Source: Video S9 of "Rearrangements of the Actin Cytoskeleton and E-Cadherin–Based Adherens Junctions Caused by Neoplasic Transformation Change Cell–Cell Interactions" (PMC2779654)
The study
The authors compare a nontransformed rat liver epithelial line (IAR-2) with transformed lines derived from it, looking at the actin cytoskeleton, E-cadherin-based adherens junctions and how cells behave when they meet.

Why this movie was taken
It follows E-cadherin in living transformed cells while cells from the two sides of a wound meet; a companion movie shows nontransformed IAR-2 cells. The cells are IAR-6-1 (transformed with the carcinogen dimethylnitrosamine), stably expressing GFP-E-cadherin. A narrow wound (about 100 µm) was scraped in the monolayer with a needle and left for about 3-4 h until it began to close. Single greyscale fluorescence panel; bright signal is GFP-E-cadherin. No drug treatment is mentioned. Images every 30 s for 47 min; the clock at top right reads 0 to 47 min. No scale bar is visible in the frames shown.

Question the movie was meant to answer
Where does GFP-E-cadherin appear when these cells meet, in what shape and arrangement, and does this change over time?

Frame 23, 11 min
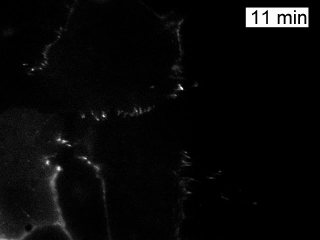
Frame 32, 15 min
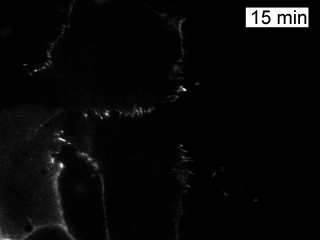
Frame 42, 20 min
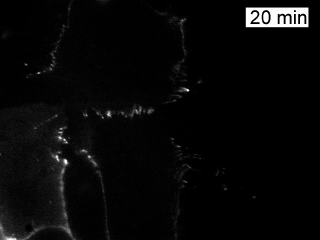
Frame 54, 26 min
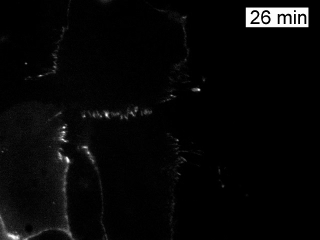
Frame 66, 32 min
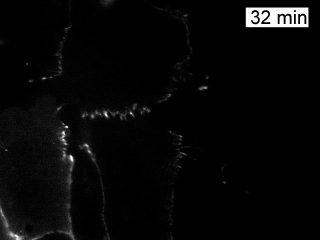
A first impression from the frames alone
Opposing sheets shear past each other while the row travels as a near-constant-length unit and switches which cell it follows. Seen: the nearer half first creeps with the upper cell. From about 22-24 min the whole row reverses and follows the wide lower cell's right boundary, while the upper cell's side boundaries keep moving the other way until about 40 min. Row length stays roughly constant and dashes stay separate. Known: cadherin clusters couple to actin in both cells. Inference: the stronger grip on the clusters may pass from one cell's actin to the other's, so the contact behaves like a slipping clutch. Passive shear between the sheets should tilt every dash in one sense. Some dashes in the nearer half seem to lean the opposite way, so tilt may report active pull, but I have not measured it.

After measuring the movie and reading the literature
E-cadherin row reverses near a splitting corner
In one contact between two tumour-like cells, a row of E-cadherin streaks drifts one way and then the other; the nearest edge of the upper cell also goes over to leftward motion, so a change of grip between cells is not shown, and a nearby corner contact splits at about that time without proof that it is the cause.

The tests that would settle cause are missing: actin was not imaged, nothing was cut, and there is one corner split in one movie. The timing test that could be run weakened after drift correction.

When two transformed liver cells meet across this wound, E-cadherin gathers in a row of separate streaks. The first reader proposed that the row travels as a unit, then changes which cell it follows, like a slipping clutch.

The reversal is real. Streaks persist as continuous lines. Five of six move right in frames 23-45, and six of six move left in all four windows from frame 54 on, whichever of two drift references is subtracted. Its exact moment is not fixed: turning frames range from 31 to 52 depending on streak and reference. The row is also not rigid at first: the near third stretches from 13 to 23 px while the next part shortens from 37 to 28 px, and spacing is nearly fixed only after about frame 54.

The clutch reading compared the row with distant boundaries. The upper cell's higher right side agrees in direction with the main streak in only one of five windows, but its corner nearest the row agrees in five of five, and the low part of the lower cell's boundary in four of five. The lower boundary nearest the row opposes it in one of three. Both margins mostly go left with the row, so a handover of grip is not shown, though without actin it is not excluded.

Near the reversal, the upper cell's corner contact with a third cell splits. The outer piece jumps 14 px right in frames 48-60, and cell-side dashes go left from about frame 44. In raw data all six streaks have their fastest step between frames 39 and 60 at frames 50-51. Against this, only two of six keep that timing relative to the lower cell's left edge and four of six relative to debris; over the whole later movie four of six are fastest at frames 88-92 instead; one streak slows early; and one corner dash briefly moves right. Loss of hold at the corner is a reasonable contributor, at about 45%, against about 35% for a general tug-of-war or turning.

Tilt does not decide. The paper shows this row in Fig 6B-C and reports that junctions relocate, elongate and break, but the passages read do not discuss the reversal. Movement of junctions toward the harder-pulling cell is published in endothelium. What remains is one modest new instance, with no repeat testable in four other movies opened.

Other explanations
1. Changing tug-of-war or cell turning, the corner split being a consequence or a coincidence (about 35%). For: early slowing of r131, renewed leftward motion after frame 66, fastest motion late in 4 of 6 streaks. Against: does not by itself explain the raw step at frames 50-51, though drift may.
2. Slipping clutch, grip handed from upper to lower actin (about 15%). For: the row parts from the higher upper-cell boundary, and agrees with the low lower-right boundary in 4 of 5 windows. Against: the upper cell's own nearest edge goes left with the row (5 of 5 windows by composite track), and the nearest lower boundary opposes the row in 1 of 3. Boundaries are not actin, so it is not excluded.
3. Stage drift as the whole cause (below 5%): 24 of 24 later streak-windows stay leftward after either correction. Drift can explain much or all of the near-half step at frames 45-54.
4. Streaks replaced in a travelling pattern (below 3%): continuous lines in kymographs.
5. Tilt reporting active pull: undecided. The late lean-left average in the far half is opposite to a simple shear prediction using the higher upper cell, but the upper edge itself moves left, so the prediction is unclear.

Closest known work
Nearest: PMC4947187 (opened). When pulling between cells is unbalanced, focal VE-cadherin junctions 'displace in the direction of the cell that pulls away'. Same: actin-linked radial junctions moving bodily under unequal pull. Differs: endothelium, no reversal set beside a neighbouring contact split. What is left as new is only one IAR-6-1 row that reverses along the contact near the time of a corner split.
PMC4398973 (opened): inter-cellular actin clutch and tension release in colliding Drosophila hemocytes; actin flow was measured there, not here.
PMC7140442 (opened): unstable punctate AJs and centripetal flow in IAR-20 cells after EGF; no along-contact reversal in passages read.
PMC2779654 (source, opened): relocation, elongation and breakage of AJs described generally.
PMC4514802 and PMC6258672: abstract openings only; IAR-6-1 junctions with normal cells, and shear versus tension on E-cadherin in Drosophila.

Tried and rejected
My earlier claim that most shear lies in a smooth velocity gradient inside the upper cell is withdrawn. In frames 78-86 the right boundary from top down reads +0.42, +0.68, -0.15, -0.36, -0.44, then -0.22 and -0.13 (y88-96), then -0.74: it changes from right to left but is not smooth. My earlier claim of tight timing with the split is narrowed by drift correction. The composite y96-103 track bridged dashes, so separate seeds were run; the leftward turn near frame 44 survives, a shared earlier rightward phase does not. The bright-piece track after frame 80 is unreliable. The haze was unusable as a reference; the fixed dark spot may be dirt on the camera. The pooled frame-to-frame median shows no jump, but slow common shift in frames 45-54 remains possible. r124, r140 and r149 jumped ridges and were dropped. Tilt method recovered synthetic slants, but segmented streaks were too few and mixed. One correlation script failed and was rewritten.

